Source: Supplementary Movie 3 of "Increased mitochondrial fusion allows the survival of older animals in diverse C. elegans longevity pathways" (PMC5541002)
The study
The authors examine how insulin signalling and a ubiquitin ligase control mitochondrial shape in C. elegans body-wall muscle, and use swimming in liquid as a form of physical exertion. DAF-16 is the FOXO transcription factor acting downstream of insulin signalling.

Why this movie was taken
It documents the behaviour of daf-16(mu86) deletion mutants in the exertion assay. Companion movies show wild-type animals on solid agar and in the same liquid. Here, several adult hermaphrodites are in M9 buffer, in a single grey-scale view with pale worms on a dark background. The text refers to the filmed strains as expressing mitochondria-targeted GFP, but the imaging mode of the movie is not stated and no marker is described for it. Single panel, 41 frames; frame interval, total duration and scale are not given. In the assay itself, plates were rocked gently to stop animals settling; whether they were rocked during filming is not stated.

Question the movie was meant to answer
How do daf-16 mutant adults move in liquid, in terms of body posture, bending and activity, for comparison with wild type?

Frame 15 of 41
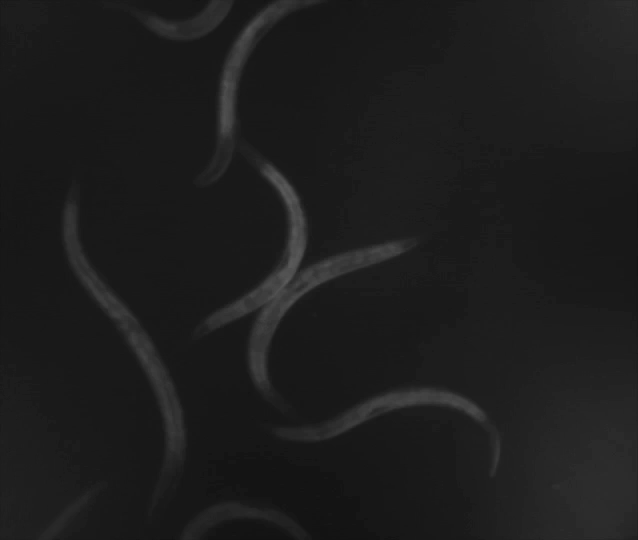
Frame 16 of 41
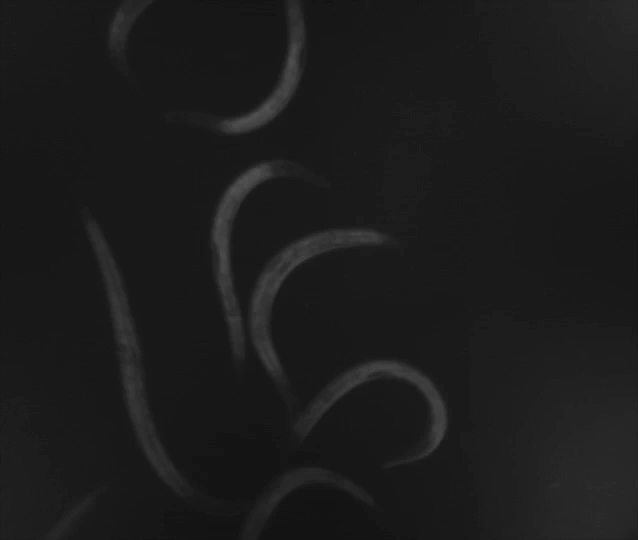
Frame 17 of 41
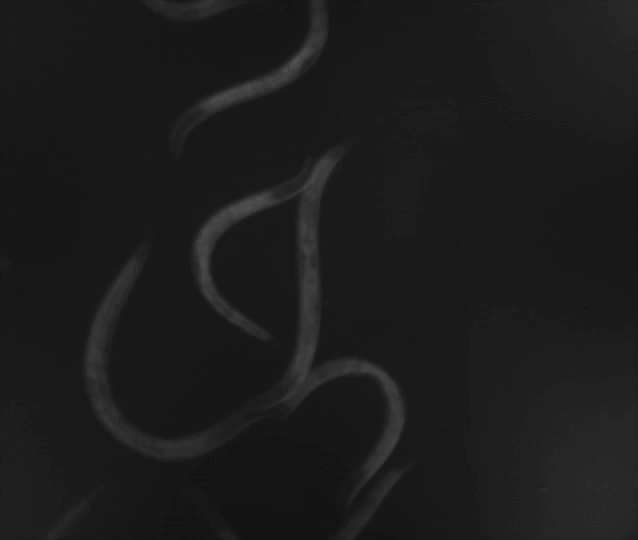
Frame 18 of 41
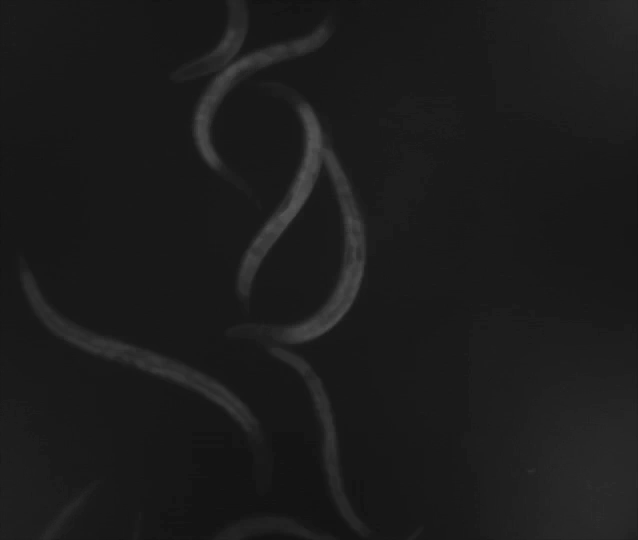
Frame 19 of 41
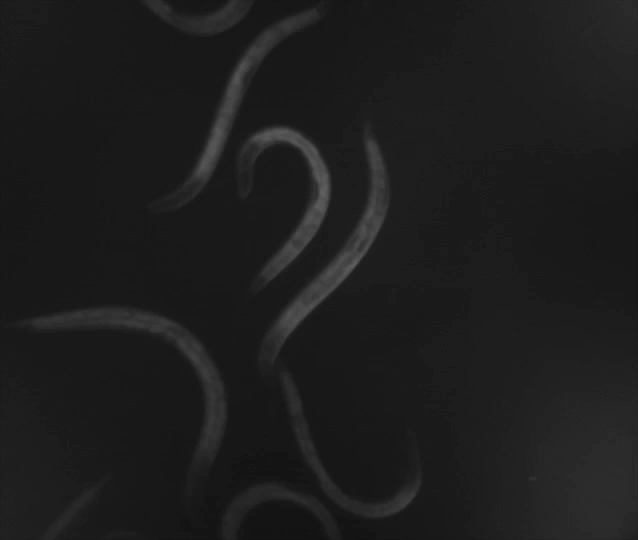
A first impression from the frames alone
The slender worm takes up the upper worm's four-frame rhythm after their heads meet, and the pair then stays nearly in step. Seen in frames: the slender worm repeats the same C at about frames 4, 7, 10 and 13 (three-frame spacing). The upper worm repeats its U at about 4, 8, 12, 16, 20, 24 and 28 (four-frame spacing). Their heads overlap at frame 14. The slender worm then repeats its C at about 17, 22, 26, 30 and 33, close to the upper worm's matching C at about 18, 22, 26, 29-30 and 33. By 36-40 they are about one frame apart. The match therefore lasts far longer than the frames 24-25 stressed in my notes, and it begins when the slender worm slows. Established knowledge: closely spaced swimming C. elegans can synchronise gait, attributed to steric contact. Inference: contact or near-field flow pulled the faster worm toward its neighbour, a better fit to the timing than fatigue. Chance similarity of periods, and aliasing from sparse sampling, remain open.

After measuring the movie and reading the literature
Two swimming worms pass through step, not lock
One swimming worm slows down at about the time its head meets a neighbour's, but the two rhythms then drift slowly past each other, so in this one pair the match looks like two similar rates and not one worm setting the other's pace.

The decisive tests, isolated worms and controlled spacing at full frame rate, cannot be run on this movie. What follows concerns one pair.

The claim is that a slender daf-16 worm, bending once per three frames, met the head of the worm above it around frame 14, took up that worm's four-frame rhythm and stayed nearly in step to frame 40. I traced both worms and a third neighbour in every frame and timed their bends.

The slowing is real. The slender worm's bends recur every 2.8-3.0 frames to about frame 13, then every 3.4 to 5.1, recovering to about 3.6. The upper worm recurs every 3.7-4.1 frames to about frame 26, then every 3.2-3.5. The first close head approach is at frame 14, heads 17 pixels apart. Bend waves run head to tail throughout and a third worm keeps its period, against aliasing or a change of frame interval.

The synchrony is not supported. The slender worm overshoots its neighbour's period, and its bends slide through the neighbour's cycle in the same direction in 11 of 11 steps, about 0.7-0.8 of a cycle in all. Phase locking over frames 14-41 is 0.24; a simulated locked pair gives 0.55-0.80. Frames 19-33 are near in step for about 3.5 cycles, but independent surrogates do equally well. After frame 14 the slip is no faster when the worms are further apart, although few windows are far.

Several measurements point the other way. The slowing starts within one or two frames of contact. Over the whole movie the slender worm gains on its neighbour fastest when far from it (rho 0.67), largely that one change of pace. In wild-type Movie 2 one overlapping pair has nearly coincident opposite bends for two or three cycles, too short to judge. My tests speak against strong locking; weak coupling stays open.

The cause of the slowing is untested. The worm's bends became deeper and lopsided and it turned sideways, so I infer a self-generated turn; one bump may have triggered it. Contact alone did not suffice with the plump worm, which it also touched while both kept different rates.

The paper reports only mean stroke rates and mitochondrial shape for this assay. Gait synchronisation in C. elegans is already known, as a related paper I opened states. Nothing new is established here.

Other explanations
1) Weak coupling with slips, from steric contact or near-field flow (about 15%). For: slow slip (-0.016 cycle/frame) in frames 19-33 with midlines mostly 20-60 px apart. Against: equally slow slip (-0.010) in frames 33-41, when mostly further apart (53-135 px from frame 36); plateau not beyond chance; no distance dependence after frame 14.
2) Contact slows S without synchrony (perhaps 35% as the trigger; compatible with the main reading). For: timing at frames 13-16. Against: S touched or nearly touched P in several of frames 5-13 at the fast pace, P's pace did not change, and S's rate is unrelated to S-P distance (rho -0.15, p=0.37).
3) Fatigue (under 5%). Against: S partly recovers and U speeds up.
4) Aliasing (about 3%). Against: forward waves throughout; frame interval unknown. If the plotted ~120 strokes/min held and a stroke is one cycle, 3-4 frames per cycle means about 6-8 frames/s (inference).
5) Plate rocking as common driver (under 3%). Against: S, U and P have different, separately changing periods.

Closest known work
Nearest opened: PMC8439010 (C. elegans gravitaxis; passages opened), which says gait synchronization in C. elegans can be explained by simple mechanics, citing Yuan, Raizen & Bau 2014 (PNAS). Same: swimming C. elegans coordinating with others. Differs: only cites the result; our pair slips. Yuan et al. itself was not opened (one PMC id tried from memory, unavailable).
PMC9941214 (passages opened): reference list cites metachronal waves in dense Turbatrix aceti (Quillen et al. 2021, not opened); another species, dense swarms.
PMC7478975 (passages opened): swimming alternates between beating and brief posing or rest; same: spontaneous change within an animal; differs: activity and rest, not stroke period.
PMC11775665 (passages opened): load feedback model within one undulator, not between worms.
Left as new: nothing established; only a change of pace in one worm of unknown cause.

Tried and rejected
Global frame-difference periodicity: uninformative. Full-body phase for U: impossible, tail cut off; front window used. Time-shifted records: at the strict tolerance, shifts of -2, -6, -10 and -14 frames give plateaus of 16-22 frames against 7 observed; at a looser tolerance the observed 16 lies within the range of shifted values (8-24). Simulated locked control: locking would have been seen at realistic noise (phase residuals 0.05-0.09 cycle); weak coupling was not simulated, so power against it is unknown. Distance test: no dependence after frame 14, but rho 0.67 over all frames. Wild-type pair as a positive case: inconclusive. Searches for the gait-synchronisation paper failed.

